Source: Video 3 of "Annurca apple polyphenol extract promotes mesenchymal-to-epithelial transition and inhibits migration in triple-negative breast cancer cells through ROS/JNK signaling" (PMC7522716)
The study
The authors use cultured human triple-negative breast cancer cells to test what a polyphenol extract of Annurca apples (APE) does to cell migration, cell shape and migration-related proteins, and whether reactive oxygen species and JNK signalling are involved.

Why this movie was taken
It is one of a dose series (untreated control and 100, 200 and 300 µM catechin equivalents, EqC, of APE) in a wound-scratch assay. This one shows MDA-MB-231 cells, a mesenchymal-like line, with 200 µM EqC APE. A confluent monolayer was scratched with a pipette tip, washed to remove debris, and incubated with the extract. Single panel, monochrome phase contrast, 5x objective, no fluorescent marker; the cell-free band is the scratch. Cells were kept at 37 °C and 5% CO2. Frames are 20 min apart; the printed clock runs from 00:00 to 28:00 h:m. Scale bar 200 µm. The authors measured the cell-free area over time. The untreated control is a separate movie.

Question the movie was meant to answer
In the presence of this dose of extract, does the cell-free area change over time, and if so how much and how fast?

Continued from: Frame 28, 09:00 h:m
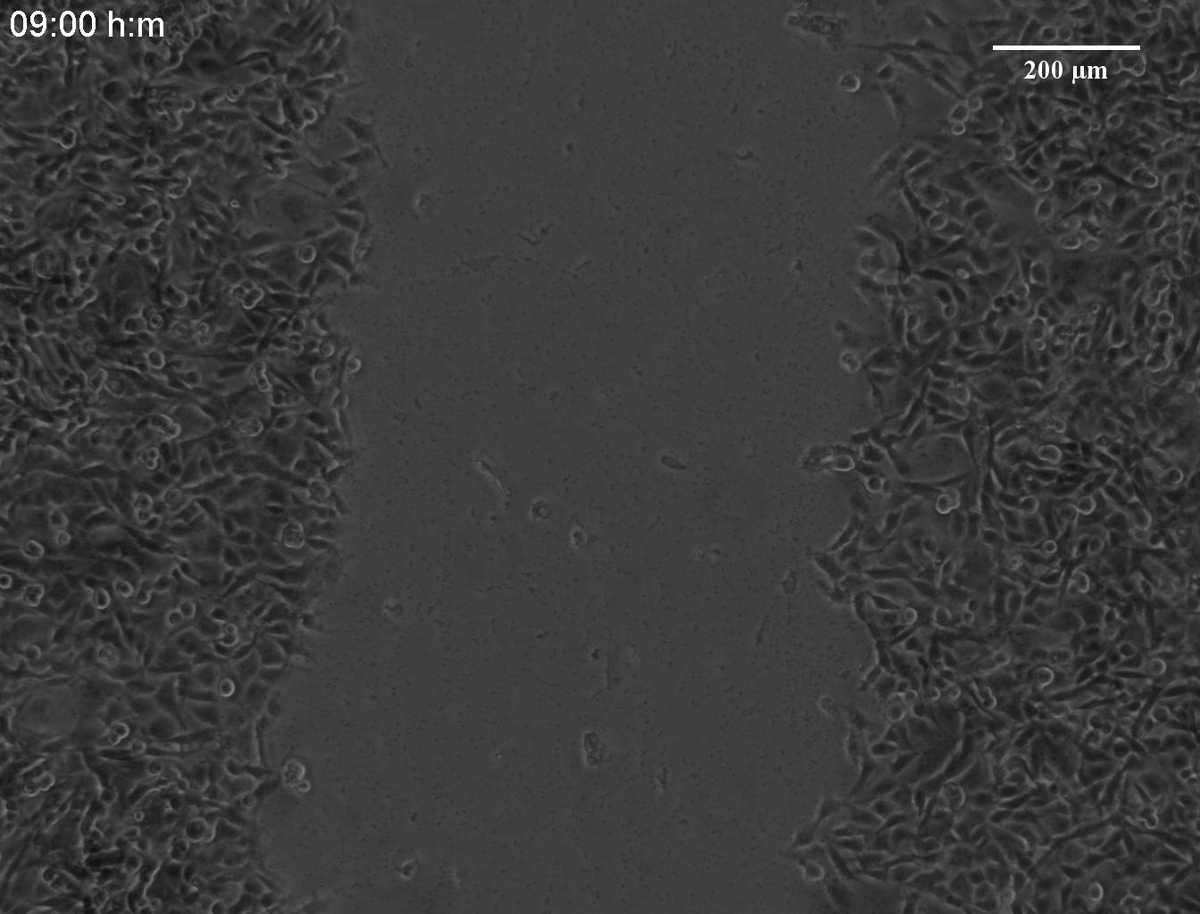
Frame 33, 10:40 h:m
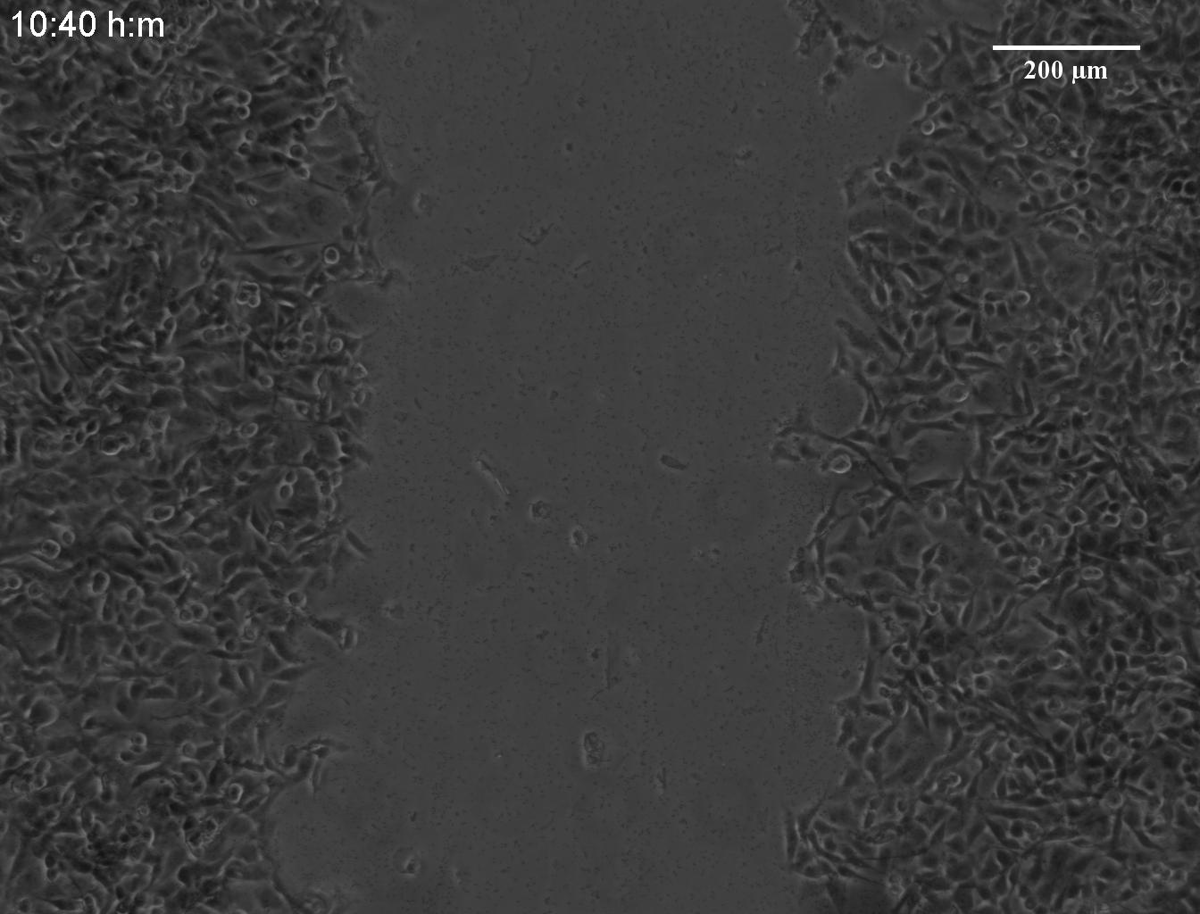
Both fronts keep migrating into the wound under 200 µM EqC. Most stretches gain roughly 10–40 µm in 100 min, with up to about 50 µm at pointed left-hand leaders, leaving about 0.55–0.75 mm open.

The isolated sphere that the upper right leader had become now divides: it is two-lobed at 09:20, two small cells by 09:40, and these spread and rejoin the sheet by about 10:40. Rounding of that leader was therefore mitosis, not lost adhesion. Behind it, an elongated cell withdraws and a bare-looking recess widens, so local retraction still offsets some of the advance.

At the lower left the rounded pair flattens between 09:20 and 10:00 into elongated cells reaching into the wound, so they regain traction. These cells were compact for about three hours, longer than mitosis usually lasts, so slow re-attachment after division or temporarily weakened adhesion are both possible.

In the right-hand middle, the leading tip spreads about 40 µm further while a rounded cell persists just behind it. Just below, edge cells stretch into a curved chain around the front of a very large flat cell with a visible nucleus, probably under tension from the leaders.

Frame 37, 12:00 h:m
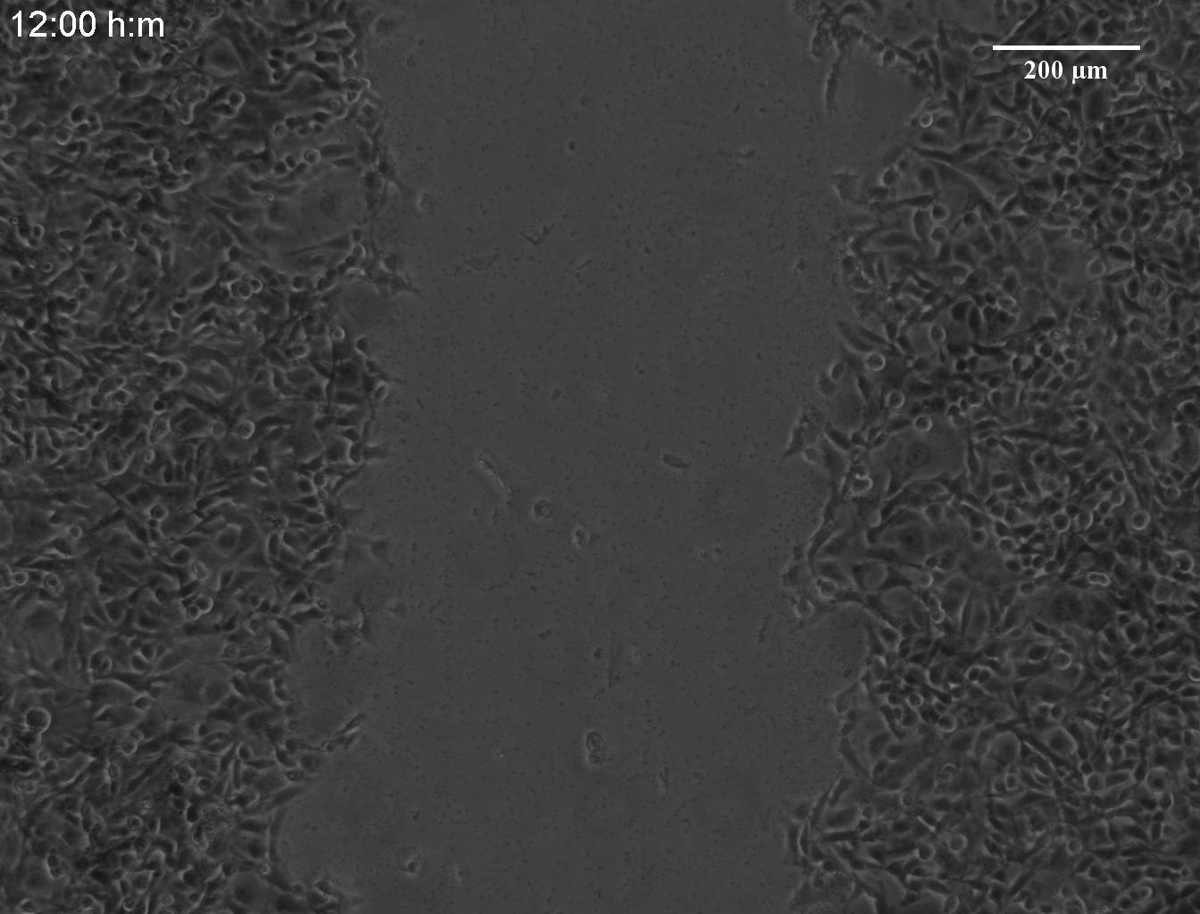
Both fronts still migrate under 200 µM EqC, but the left-hand sheet now does most of the work. Its pointed leaders gain roughly 20–35 µm in 80 min, including the re-spread lower-left cells, which keep reaching diagonally into the wound. That sustained protrusion shows their traction has recovered. Most of the right-hand front gains 15 µm or less, leaving roughly 0.55–0.7 mm open, wider at recesses.

The right-hand middle leader shortens back about 15–20 µm and becomes more compact, so its new adhesions probably failed to hold against contraction. Just above and behind it, several cells round up near the margin, which may further reduce local traction; mitosis and weakened adhesion both remain possible.

Behind the upper left edge, a sphere becomes two-lobed around 11:20 and then gives way to compact, less bright cells, favouring division. The pale area beside it contains a faint granular body, probably the nucleus of a very thinly spread cell, so it should not be read as bare substrate.

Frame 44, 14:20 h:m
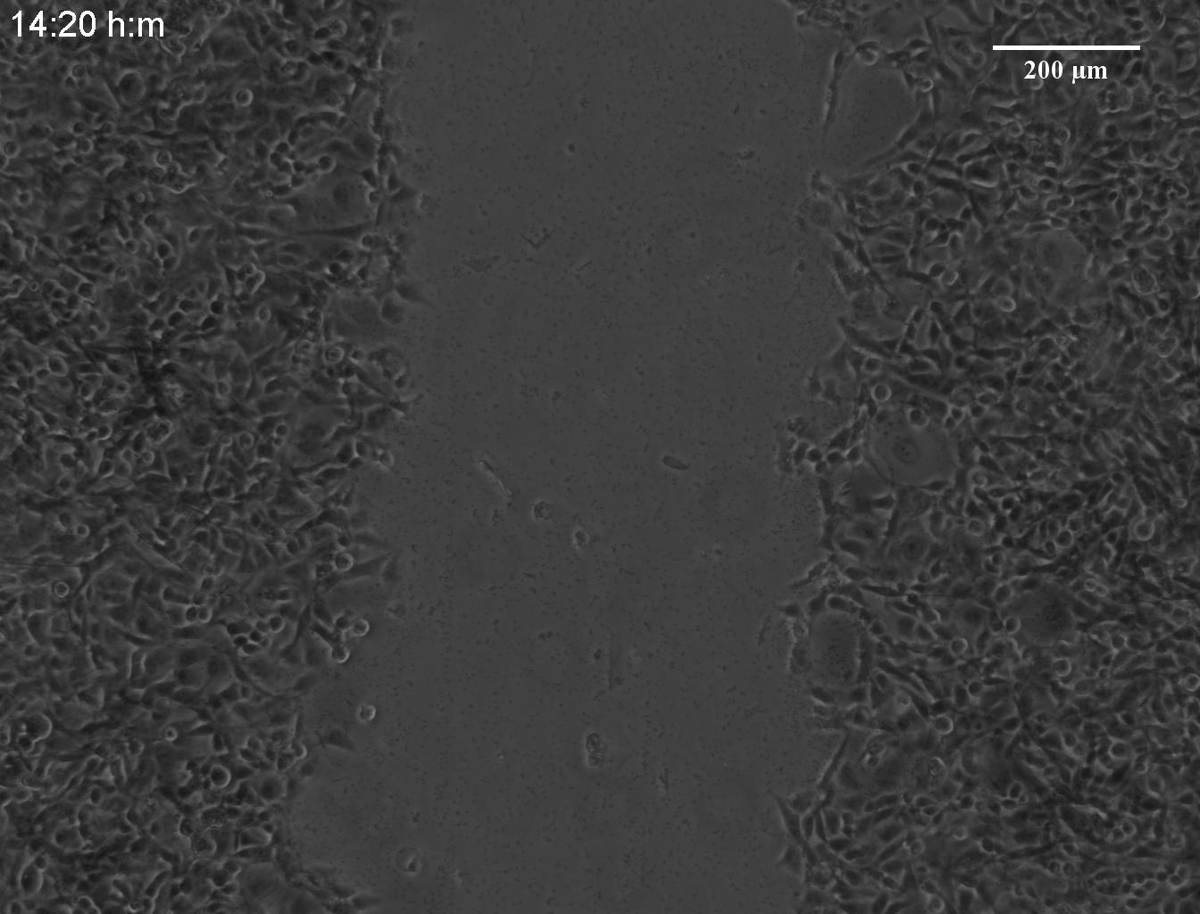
Both fronts keep migrating under 200 µM EqC, and the left-hand sheet advances more overall, gaining roughly 20–45 µm along most of its length as recesses fill. The largest local gain is on the right-hand sheet below its middle, where cells stretch around a pale oval by about 13:20 and carry the margin roughly 50–80 µm outward across a former bay; the oval could be encircled substrate or a very thin cell. Much of the rest gains 25 µm or less in 140 min, leaving roughly 0.5–0.7 mm open.

Leaders still lose what they gain. The lower-left chain breaks at about 13:00: its foremost cell stays where it had reached and rounds up alone, while those behind draw back to the sheet. The sphere remains there at 14:20. Its link to followers and its own spreading have both failed, though mitosis cannot be excluded. The right-hand middle leader has become a cluster of compact, rounded cells that hardly advances.

Behind that cluster lies a giant, thinly spread cell. A cell apparently the same has been there since the start, its nucleus visible for hours, and it has widened from roughly 60 to over 100 µm as neighbours thin out. It is probably polyploid; such cells cover substrate without adding many cells.

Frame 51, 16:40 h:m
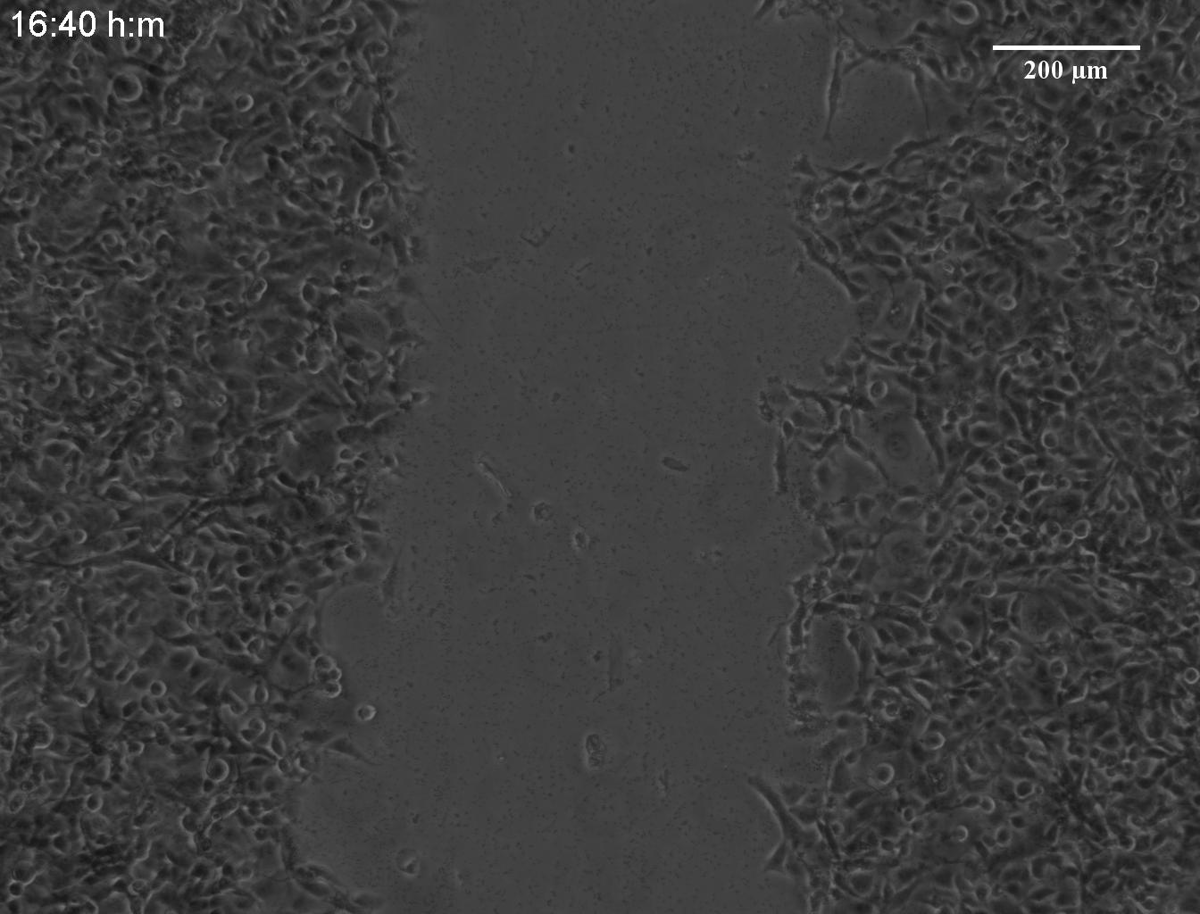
Both fronts keep migrating under 200 µM EqC, but this is one of the slowest stretches so far, about 5 µm/h per side. The right-hand middle leaders regain ground: the compact cluster there gives way to elongated cells that push the margin about 25–45 µm outward, so rounding at this site did not permanently end protrusion. Pointed cells at the lower right gain about 40 µm, and most left-hand stretches gain 30 µm or less over 140 min, leaving roughly 0.45–0.65 mm open.

Contraction still offsets this. Between the advancing upper and middle right-hand cells, the margin draws back into a recess. A smooth patch also widens at the lower left, either bare substrate or a very thin cell. Two rounded cells beside it become a group of about four by 15:00, a pace that suits both dividing although recruitment is possible; the group then stays compact and shifts slightly back toward the sheet.

The lone lower-left sphere has stayed round and nearly stationary for over three hours, making the normal mitosis left open at 14:20 unlikely; failed adhesion, mitotic arrest or dying are better candidates.

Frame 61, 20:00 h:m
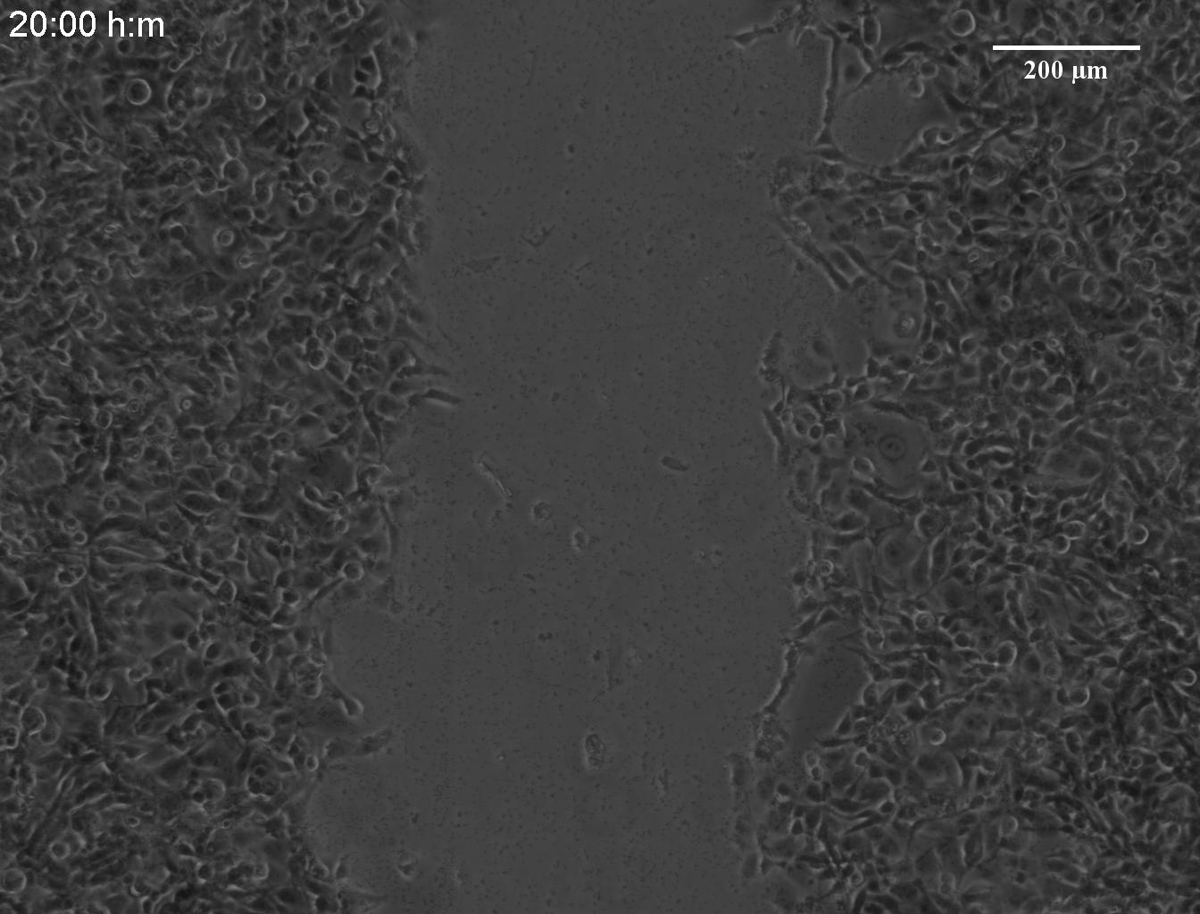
Both fronts keep migrating under 200 µM EqC, but more slowly than in the first hours: most stretches gain roughly 10–40 µm in 200 min, about 7 µm/h per side, leaving about 0.41–0.6 mm open.

The right-hand sheet advances largely by bridging recesses. At the top, a slender strand growing down across the mouth of a pale area meets the cells on the far side by about 17:40–18:20, closing it off; at the lower right, another strand bows into the wound, so the margin advances while the area behind it stays sparse. In the recess between the upper and middle leaders, a small cell moves out from the middle group by 18:00–18:40 and flattens into a very thin cell with a visible nucleus, reversing the withdrawal seen at 16:40.

On the left-hand middle, slender leaders extend about 40 µm by 18:20, then stall. The lone lower-left sphere is still at its site: from about 17:40 a thin process ties it to the rounded cluster behind, and by 20:00 it is drop-shaped. A cell that keeps its place and makes a process is alive and attached, so the dying reading weakens; long mitotic arrest also becomes less likely. Below it, elongated cells reach further into the wound.

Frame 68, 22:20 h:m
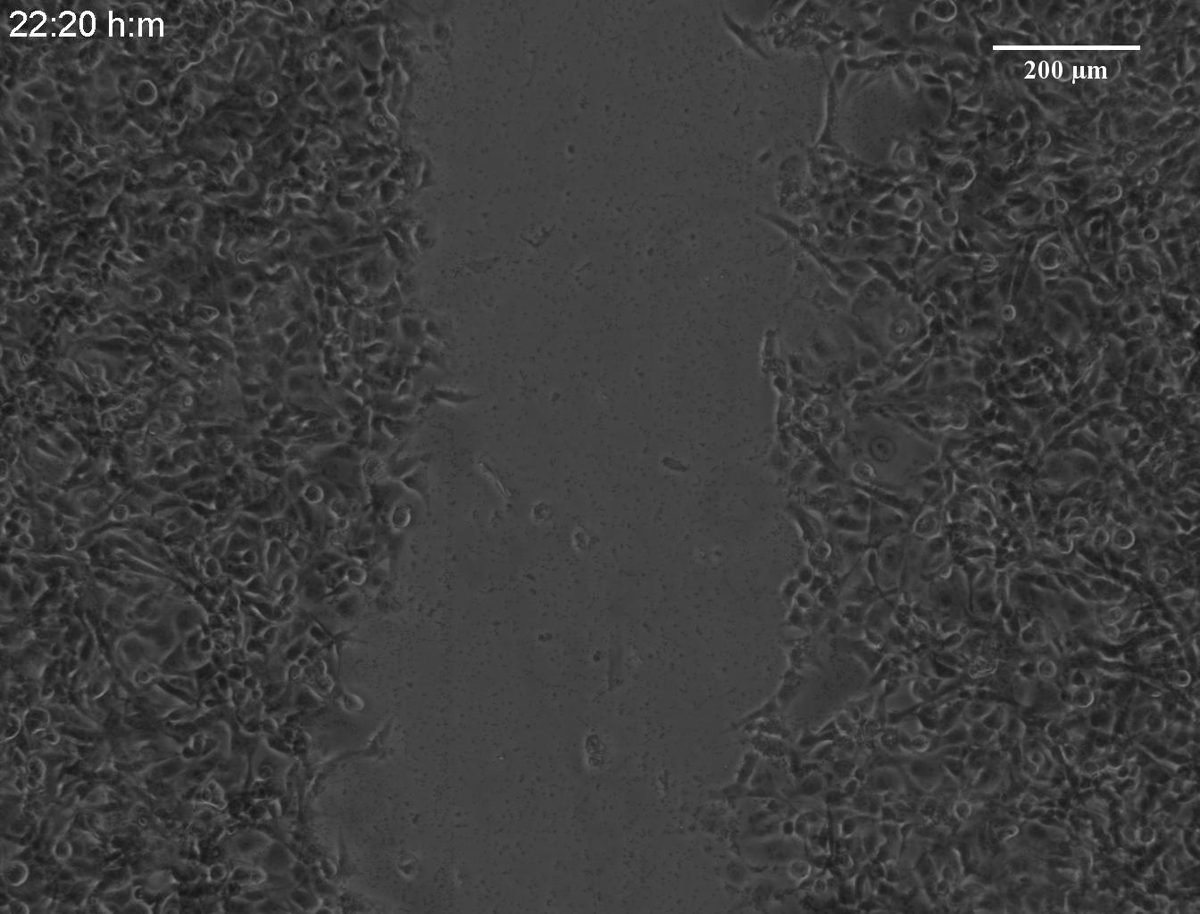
Both fronts keep migrating under 200 µM EqC, but gains are small and local. The lower right-hand margin and the upper right-hand leader extend roughly 25–45 µm in 140 min, while much of the left-hand front advances 15 µm or less. About 0.4–0.57 mm stays open. On the left-hand middle, a slender leader stalled at 20:00 moves about 30 µm outward, so its traction was not permanently lost.

In the lower right-hand sheet, the strand that bridged a recess thickens around 20:40–21:20 and holds its position while the pale area behind it shrinks by nearly half. Followers are probably consolidating ground that the bridge enclosed, although contraction of a very thin cell would look similar. The strand across the upper recess persists with less filling, roughly a quarter.

Well behind that lower front, a cell that had stayed spherical since about 12:20 becomes two-lobed at 20:40 and a compact group of two or three rounded bodies by 21:20. Division fits the splitting, but eight hours of rounding is far longer than the one to two hours other dividing cells here take. Delayed mitosis is therefore more likely than an ordinary one, and blebbing of a failing cell is possible; either way it adds little to closure.

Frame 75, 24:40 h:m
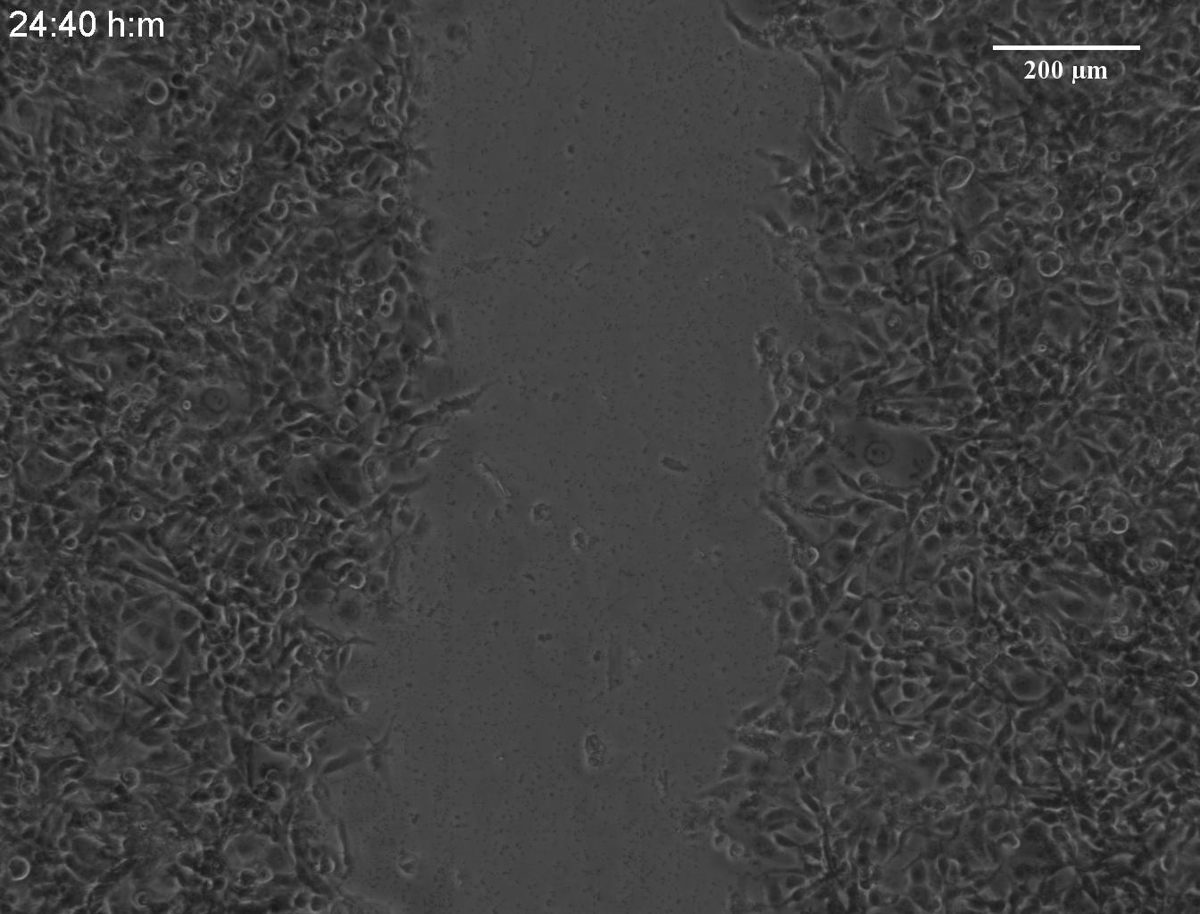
Both fronts keep migrating slowly under 200 µM EqC, about 4 µm/h per side, and much of the work is now consolidation behind the right-hand leaders. The pale upper recess shrinks steadily from about 23:00 and is mostly occupied by spread cells by 24:40, with its outer margin hardly moving; the lower one fills too. Cells visibly wedge in from the inner side of the upper recess, so followers are filling it, though contraction of thin cells would also shrink these areas. Stretches of margin between them gain roughly 15–40 µm, a little more in the recess beside the upper leader. That leader draws in its long trailing part while its tip gains almost nothing. About 0.38–0.56 mm stays open.

On the left, the slender middle leader gains only about 10 µm but broadens and joins elongated followers. Lower down, the foremost cell becomes star-shaped, reaching several ways without net advance, and just above it the drop-shaped cell that was once a lone sphere still keeps its rounded body in place. At the margin between these and the middle leader, a sphere becomes a pair by 22:40 and blends into flatter cells by 24:00, fitting mitosis and re-spreading; division therefore probably still adds cells at the front itself.

